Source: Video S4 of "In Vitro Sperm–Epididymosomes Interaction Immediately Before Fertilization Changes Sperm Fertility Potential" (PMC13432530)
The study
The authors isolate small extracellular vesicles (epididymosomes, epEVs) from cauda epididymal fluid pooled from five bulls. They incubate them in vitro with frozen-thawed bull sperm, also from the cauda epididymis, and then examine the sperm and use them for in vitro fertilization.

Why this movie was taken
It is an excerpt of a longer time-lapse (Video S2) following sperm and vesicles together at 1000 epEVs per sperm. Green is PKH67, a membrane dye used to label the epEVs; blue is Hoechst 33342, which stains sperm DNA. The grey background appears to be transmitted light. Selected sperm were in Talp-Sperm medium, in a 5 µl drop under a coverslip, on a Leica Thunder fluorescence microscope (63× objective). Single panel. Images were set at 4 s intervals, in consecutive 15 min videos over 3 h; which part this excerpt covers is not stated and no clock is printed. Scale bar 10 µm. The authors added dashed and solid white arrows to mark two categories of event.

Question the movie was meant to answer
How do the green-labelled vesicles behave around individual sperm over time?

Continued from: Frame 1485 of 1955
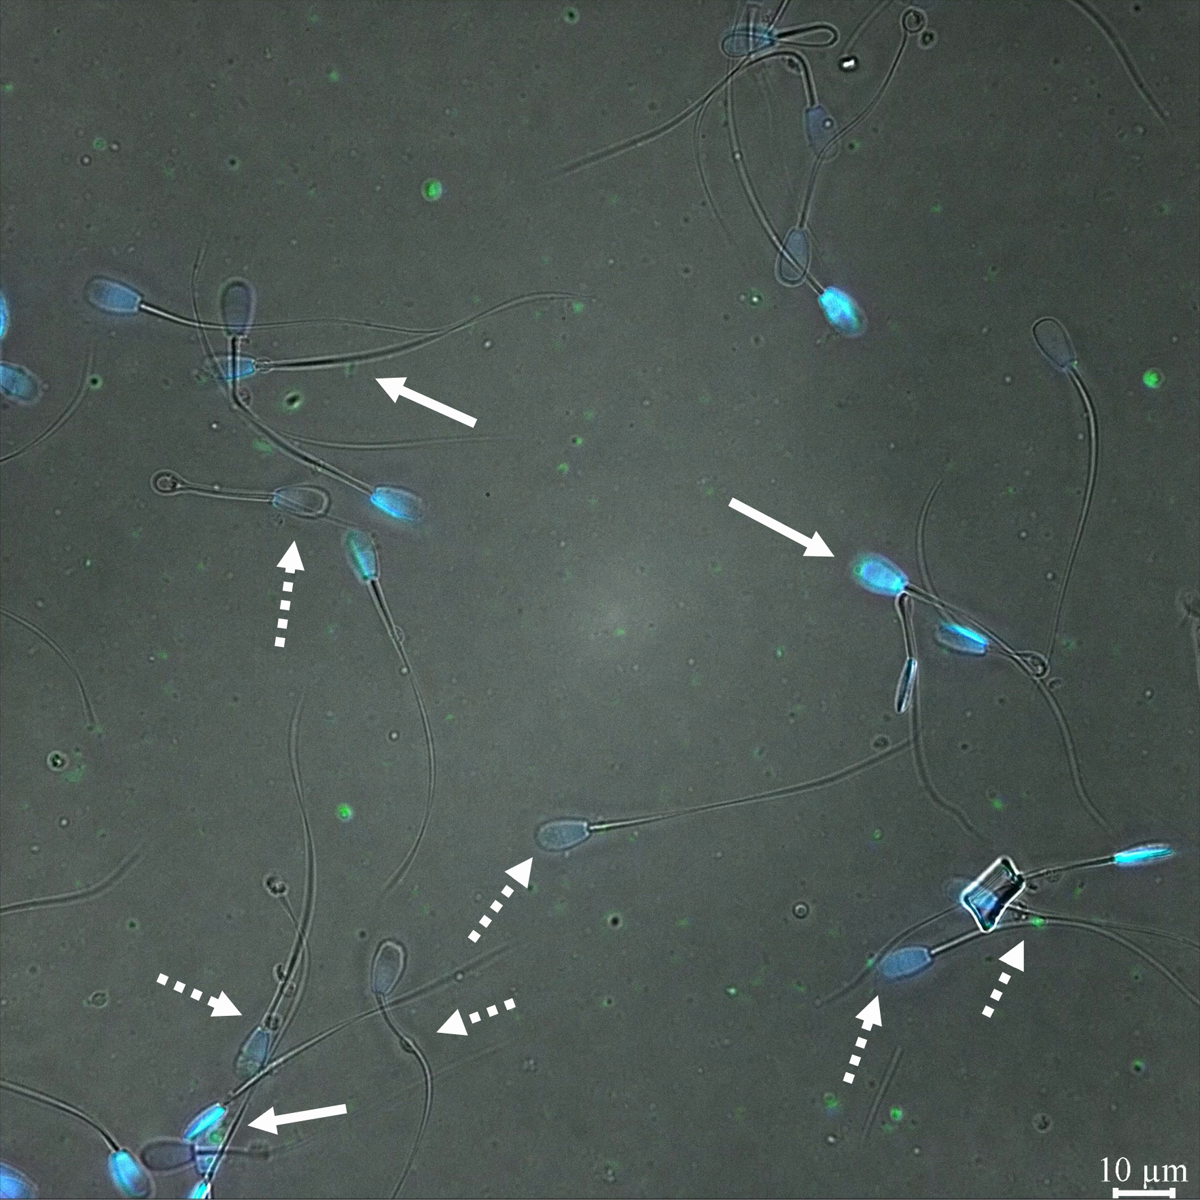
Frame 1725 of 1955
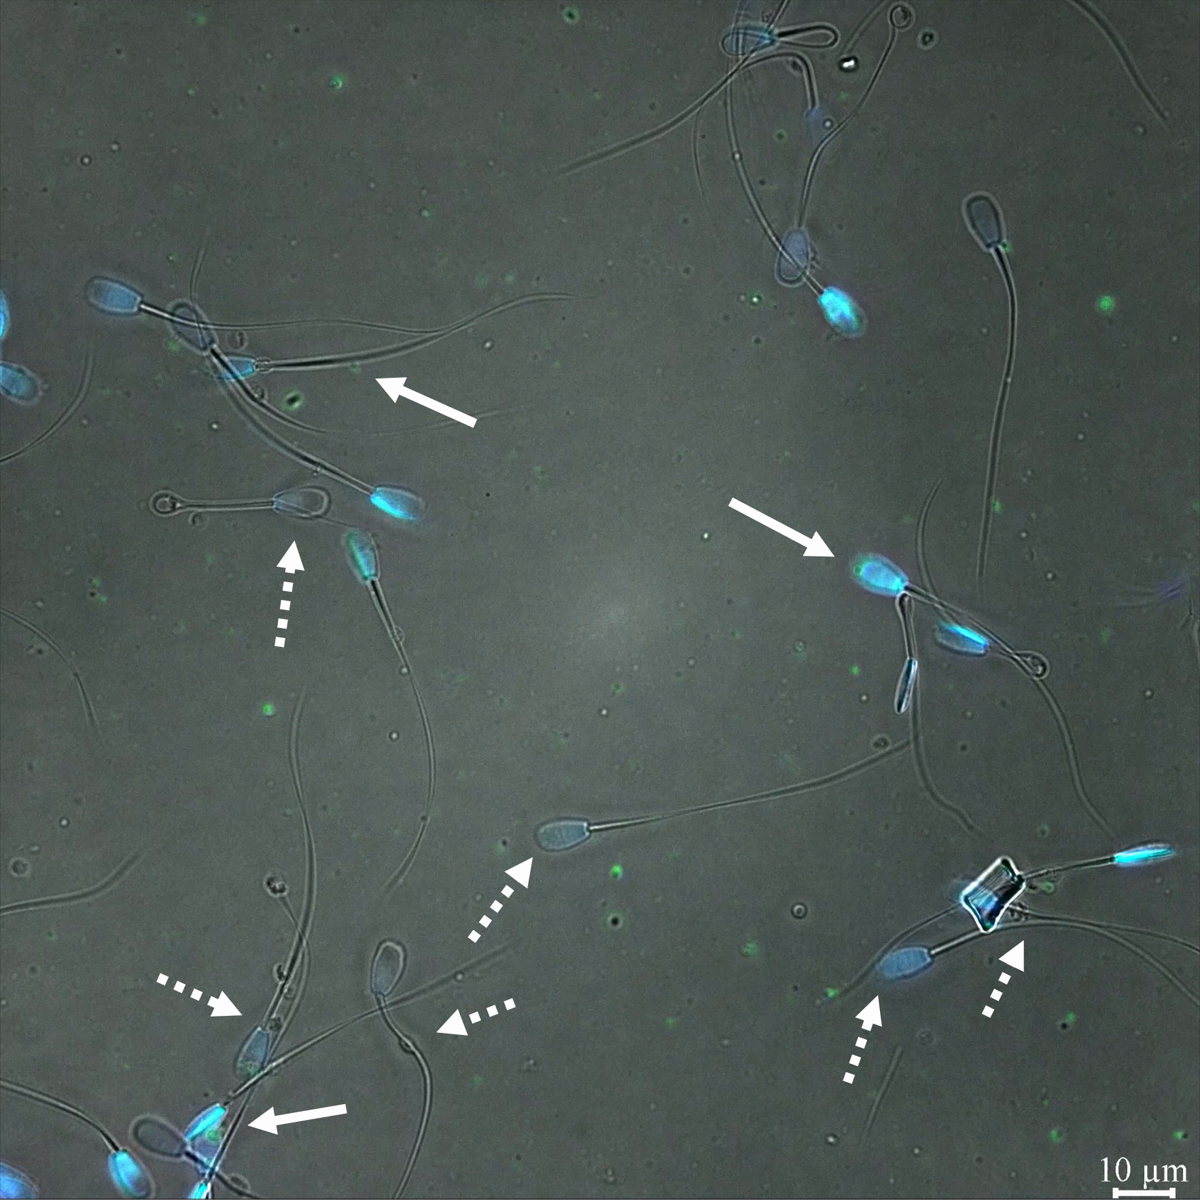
PKH67-labelled material has come away from the flagellum at the right-hand dashed arrow. It is still there early on, but later its place is empty, with only a fainter patch a few micrometres off. My reading of retention was wrong: this was prolonged but reversible contact, fitting dashed arrows as transient encounters. Another punctum has just reached the flagellum tip near the lower dashed-arrowed head, as yet only a candidate.

The free sperm at right clearly has PKH67 at its neck again while it rises about 23 µm. Its earlier fading was therefore probably defocus rather than complete loss, which supports binding at the neck. A free punctum nearby follows a nearly parallel path but goes only about 15 µm, so shared flow explains the direction; different depth or weak motility could explain the extra distance.

Label at both solid-arrowed heads and the faint tail trace persist without visible spread. Near that tail, an unmarked head stays put for most of the interval, then swings roughly 8 µm, suggesting loose tethering.

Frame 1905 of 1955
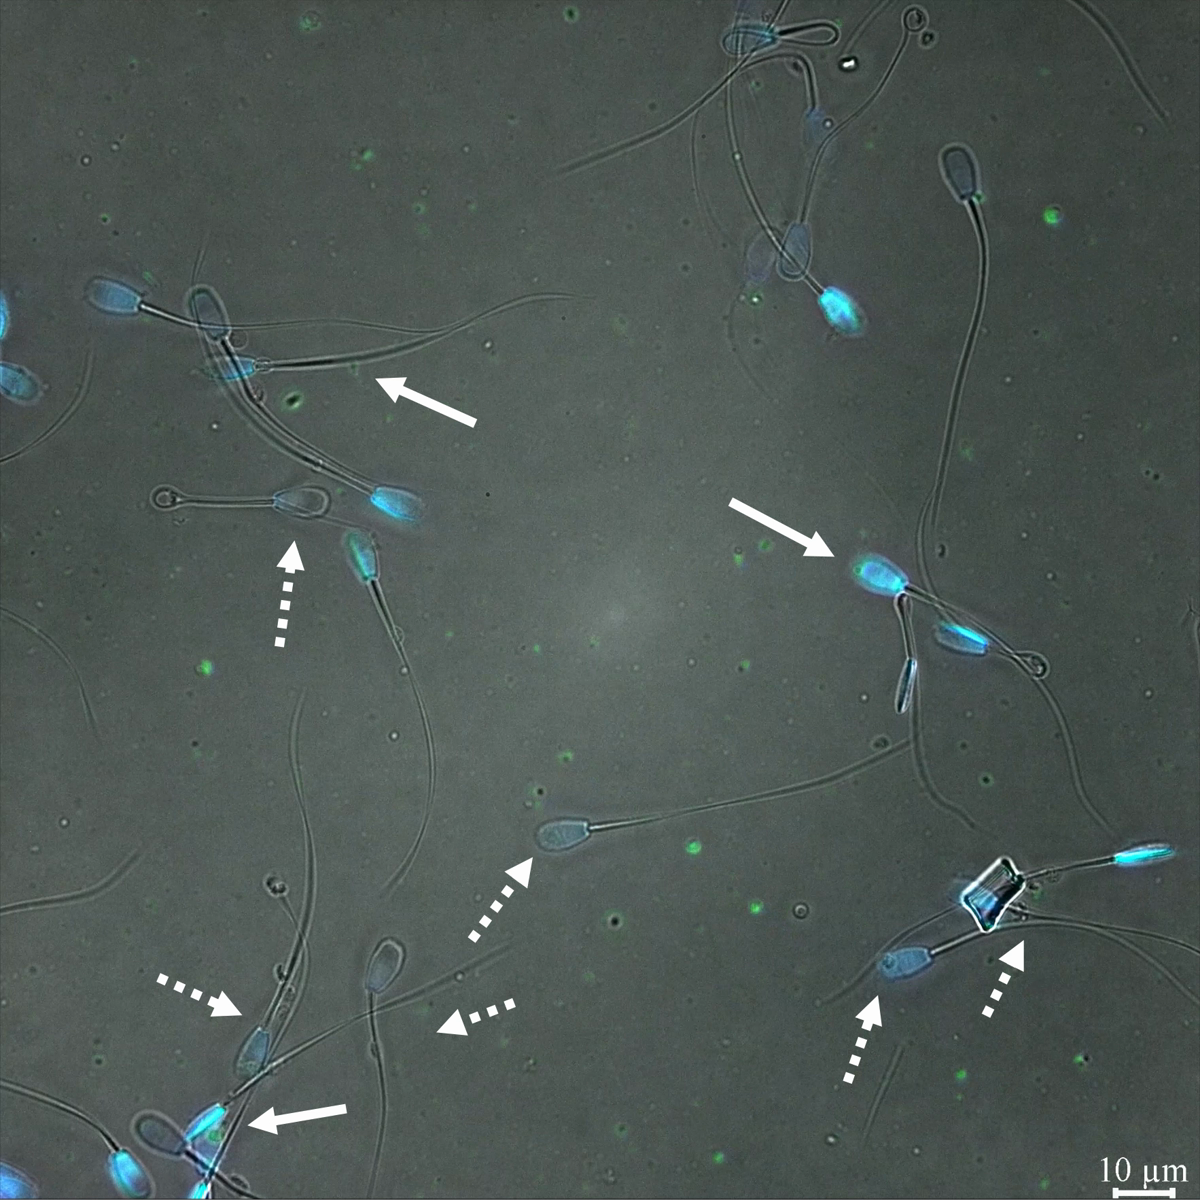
PKH67-labelled material still meets sperm mostly by passing carriage. The punctum at the flagellum tip near the lower dashed-arrowed head has gone, and another rests at the neck of the central dashed-arrowed sperm for a few images before moving on. A round particle settles over the front of the lower dashed-arrowed head late on, but it is dark in transmitted light and adds no PKH67 signal, so it is not a vesicle contact. Label at both solid-arrowed heads persists without visible spread, and the faint trace at the solid-arrowed tail is still in place.

The free sperm at right keeps PKH67 at its neck throughout, strengthening the case for binding, though fusion remains unshown. It rises only about 9 µm while the punctum beside it goes about 16 µm in a similar direction. At about 0.2 µm/s it has slowed to the drift or below it, so shared flow suffices and no propulsion is evident. Slight drag from its tail as it nears the solid-arrowed head group could contribute.

Near the crowded heads, a dashed-arrowed flagellum swings about 7 µm early on while its head barely moves. Flow bending a tethered cell or residual motility could explain that.

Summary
Cauda sperm, largely unable to make new proteins, can receive material from epididymosomes, but a vesicle must first meet and hold a sperm membrane. Here a slow drift, about 0.3 µm/s and similar across the field, carries PKH67-labelled puncta (probably clusters or dye aggregates) past mostly adhered sperm, and few are retained. If each new image spans about 12 frames and 4 s, the excerpt lasts about 10.4 min; the last 90 or so frames repeat the final image.

Label sits on both solid-arrowed heads, with a faint trace at the solid-arrowed tail, from frame 1 to the end. Dashed-arrowed contacts come and go: one head is visited around 0.5–1 min and clear by 1.5 min. Another punctum reaches a flagellum by about 7 min, seems retained at 8, and leaves at about 8.5. One free sperm, followed for over six minutes, keeps label at its neck while it travels head-first round a wide arc, slows from over 2 µm/s to about 0.2 µm/s, and is jostled by another sperm. Several free sperm move faster than the puncta on arcs of different direction. Slow swimming is the best reading, although beats are unresolved and flow at other depths is not measured.

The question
Largely answered for behaviour, not for delivery. Around individual sperm, most labelled puncta pass by, some linger reversibly, and a few remain. Frames 89–281, 821–989 and 1229–1725 show transient encounters; frames 1, 281, 821, 1229 and 1905 show the persistent head labels. Solid arrows therefore probably mark lasting attachment and dashed arrows passing contact.

The lasting labels were already present at frame 1, so I saw no clear capture from first contact to retention. A punctum away from any sperm also stayed still, so sticking to glass must be considered for adhered cells; the moving, labelled sperm escapes that objection. Single vesicles are unresolved, depth is uncertain, and fusion or cargo delivery is not shown.

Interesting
1. Both heads with lasting label stain strongly with Hoechst, while several dashed-arrowed heads are faint. Vesicles may favour membrane-damaged sperm: bovine epididymosomes transferred more dye to dead sperm than CD9-positive microvesicles did, while the latter favoured live sperm (PMC3681974). Confidence is low: few cells, some strongly stained heads are unmarked or dashed, and the weakly stained free sperm also carries label. Viability and acrosome stains with per-cell counts would test this.

2. Many heads look more PKH67-dominated by the end because Hoechst fades: on unmarked heads it falls to about half, while the PKH67-channel signal hardly changes (frames 1 and 1905). The shift is therefore no evidence of dye uptake during the movie. Bleed-through from Hoechst would have faded too, so the steady diffuse signal could be dye transferred before imaging, or autofluorescence. Hoechst-only and vesicle-free PKH67 controls would decide.

3. Label stays at one free sperm's neck through focus changes and a push from another cell (frames 821, 1197 and 1905). This could be a preferred binding site or residual cytoplasm; labelled epididymosomes transferred dye to acrosome and midpiece in bovine work (PMC3681974). Binding is convincing; preference is a guess from one cell. Confocal mapping on many sperm, with unlabelled-vesicle competition, would test it. Whether the cargo affects its loss of speed is open, since adhesion, cooling, light or exhaustion could do the same.

